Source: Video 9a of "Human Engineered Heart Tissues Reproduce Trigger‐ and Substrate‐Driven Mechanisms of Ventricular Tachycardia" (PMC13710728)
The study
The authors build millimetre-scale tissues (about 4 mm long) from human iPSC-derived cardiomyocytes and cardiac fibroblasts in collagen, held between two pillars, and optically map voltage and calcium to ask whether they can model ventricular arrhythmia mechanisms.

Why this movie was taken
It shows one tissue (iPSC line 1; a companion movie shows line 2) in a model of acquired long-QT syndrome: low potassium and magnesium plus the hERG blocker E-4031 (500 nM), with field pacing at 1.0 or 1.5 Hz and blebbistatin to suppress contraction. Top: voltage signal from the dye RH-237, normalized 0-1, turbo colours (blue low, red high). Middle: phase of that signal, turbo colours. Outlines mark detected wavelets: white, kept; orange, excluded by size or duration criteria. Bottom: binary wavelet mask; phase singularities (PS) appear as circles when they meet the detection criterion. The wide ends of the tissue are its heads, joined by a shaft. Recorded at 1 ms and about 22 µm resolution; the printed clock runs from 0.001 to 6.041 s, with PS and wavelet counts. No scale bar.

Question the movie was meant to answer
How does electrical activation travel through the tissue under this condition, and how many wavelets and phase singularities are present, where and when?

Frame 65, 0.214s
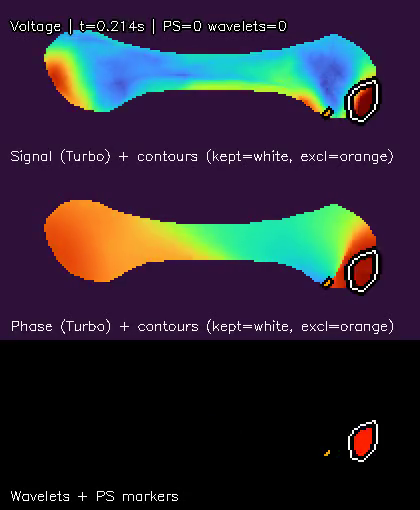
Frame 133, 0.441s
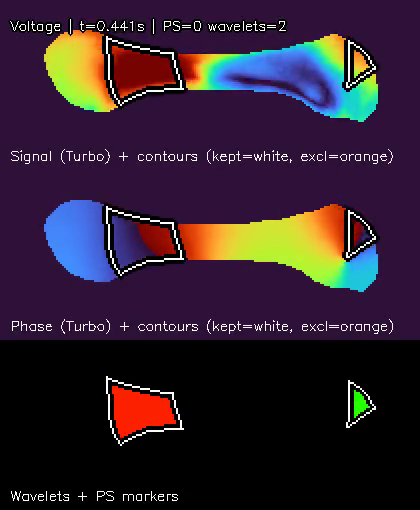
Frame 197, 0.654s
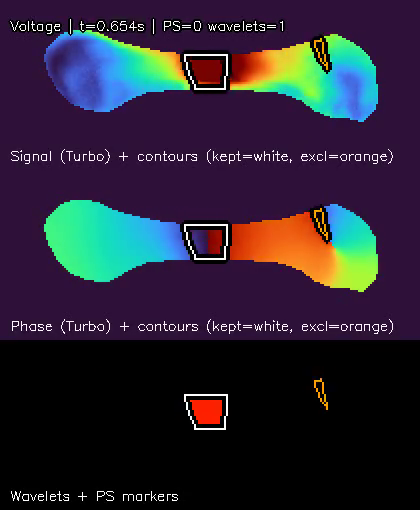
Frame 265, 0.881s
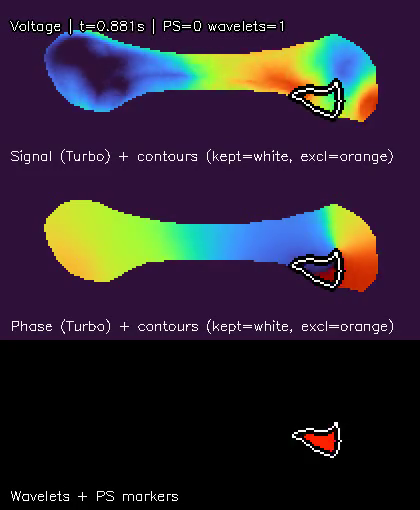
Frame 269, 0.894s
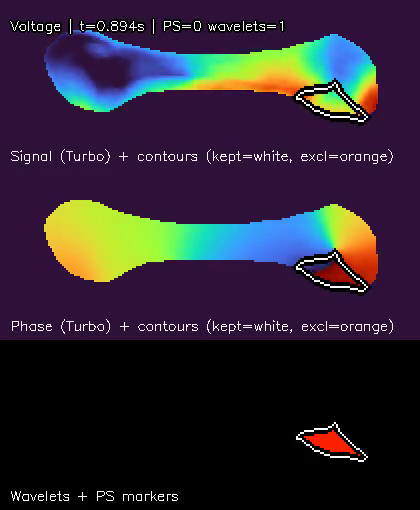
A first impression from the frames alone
A dropped beat should force a phase singularity across the tissue, yet PS stays zero. Seen: from about 0.15 to 2.84 s the near corner completes four cycles and the far head three, starting and ending nearly in step. Successive phases converge on a drifting near-head point for most of 0.27-1.16 s, and other convergences appear at the lower margin, for example near 2.07 s. Known: if phase is continuous everywhere in connected tissue, two regions cannot gain a net cycle difference without a phase defect crossing between them. Inference: the wandering convergence is probably this slip, a transient wavebreak entering at one margin and leaving at another, rather than a failed rotor. PS=0 would then mean that no defect passed the detector's criteria, not that phase was defect-free. This would link the Wenckebach pattern to the partial pivots, which the notes treat separately.

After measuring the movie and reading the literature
A dropped beat costs one unmarked wave defect
In one drug-treated strip of human heart tissue, one end beat four times while the other beat three, and during that mismatch a single swirl point drifted from one tissue edge to another although the movie's own counter reads zero; this was resolved cleanly once and not in any other movie.

Limits first. The claim rests on one slip in one tissue. The test in the paper's rotor movie went against a general rule: its two heads and middle each beat eight times, yet defects fill 42% of frames. The second mismatch in this movie does not balance. Nothing in the movie marks the stimuli, so the cause is untested. Figure 7 could not be opened.

What is seen is still clear. Between 0.15 and 2.84 s the near-head corner completed four cycles and the far head three, in voltage peaks, in regional phase (4.07 against 3.08) and in pixel-by-pixel upstrokes: three in all 465 far-head pixels, four in 208 of 210 outer near-head pixels. The control movie beats 4:4:4 without a single defect.

In a connected sheet with continuous phase, such a mismatch requires a defect to cross between the regions. I decoded the phase panel, filled in the drawn outlines and mapped winding number with no lifetime rule. One +1 defect occupies the near head at 0.29-1.21 s. Phase followed along the lower margin loses a cycle at about 0.2-0.3 s, and along the upper margin at about 1.21 s: the defect came in at one edge and left at another. Recomputed phase gives the same single slip. Phase from activation times gives +1 in 46 of 67 frames. An end point placed inside the defect's path gives two slips, so the measure works only away from it.

The near corner is steady at 0.665 s, or 1.505 Hz, matching one stated pacing rate; the far head weakens from beat to beat and resets. I infer unequal pacing capture with a Wenckebach-like far head. The paper's Supplementary Figure 8 shows that head-end EADs and bifocal collisions also occur in this preparation, so triggered beats are a live rival.

Whether the defect is a rotor stays open. It turns 1.2 times, but the corner keeps its period after it leaves. Small loops around it are mostly ambiguous, which suits a block line as well as a point. Bridged over short gaps, the track outlasts all ten scrambled surrogates; split by a stricter gap rule, its displayed-phase pieces do not.

The counter reads zero in all 454 frames, although the text says PS coexisted with wavelets here. My tracks pass the written 200 ms and half-rotation rules, so the reader's explanation, that the defect failed the criteria, is not established. Undescribed gates, manual exclusion, raw-data differences or a rendering omission remain.

Missed defects and their bookkeeping are known, as is Wenckebach block with wavebreak. What remains is one well-resolved case.

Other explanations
1. TRUE SHORT ROTOR (30%; compatible with a slip if it drifts out at another margin). For: 1.2 rotations in 0.92 s; S8 shows that this preparation makes rotors without beat loss. Against: near-corner period is unchanged after it leaves.

2. HILBERT/SMOOTHING ARTEFACT (10%). For: noisy, low-amplitude lower head; mode-scrambled surrogates have defects in 69-85% of frames and tracks of 0.29-0.55 s, so the second track's pieces (0.53, 0.15 s displayed) are not above chance. Against: the bridged first track (0.92 s displayed, 1.08 s recomputed) exceeds 10 of 10 surrogates. But with the stricter 27 ms gap the displayed track splits into 0.47 and 0.41 s, within the surrogate range. Beat counts need no Hilbert phase.

3. CONDUCTION-BLOCK LINE blurred into a point (40%, compatible with the slip). For: ambiguous at 3-px loops, +1 at 7-px loops. Contour occlusion also contributes.

4. EAD OR BIFOCAL ACTIVATION at one head (25%, compatible). The paper's Supplementary Fig. 8 shows head-end EADs colliding with waves from the other head. Extra near-head beats here could be such triggers; the steady 0.665 s period argues for pacing but does not prove it.

5. PS=0 from undescribed 'adaptive periodicity gates', manual exclusion, raw data differing from the render, or a marker omission in S9a: cannot tell. Markers are drawn in S9b.

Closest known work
Nearest opened: PMC13705599 (passages). Phase defects, including block and boundaries, cause false positive and false negative PS; all indices, boundaries included, sum to zero. Same: topological bookkeeping and missed detections. Left as new: one observed margin-to-margin crossing during a 4:3 beat mismatch in a human engineered tissue.

PMC4935945 (opened, passages): simulated Wenckebach block (described there as every second wave blocked, 1:2) at a heterogeneity, with block extension and spiral removal. Same: rate mismatch, block, wavebreak. Different: simulation, no defect counting in the passages read.

PMC11584638 (not opened): framework for excitation patterns with phase discontinuities. PMC9275727 (not opened): phase defect line detection. PMC9572396 (not opened): incomplete reentry can look like a stable rotor in phase maps.

From memory, untested: Wenckebach-like block and wavebreak at dominant-frequency boundaries; my search did not retrieve those papers.

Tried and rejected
Generalising to the paper's head/neck PS hotspots: dropped, because S8 has 8:8:8 beats with defects in 42% of frames. Counting the second slip: dropped, because phase gives 2 slips and voltage one extra beat after 2.75 s. Per-pixel unwrapping at the lower margin gave absurd counts (13 cycles). First- and last-frame defects ignored as probable Hilbert end effects. S9b markers are only a moderate positive control: 175 of 434 lie within 6 px of my defects, against 16 of 434 at random positions; only 178 of my 548 defects are marked. A first attempt on S8 and S5 ran out of memory and was redone. Wavelet counts were not pursued.

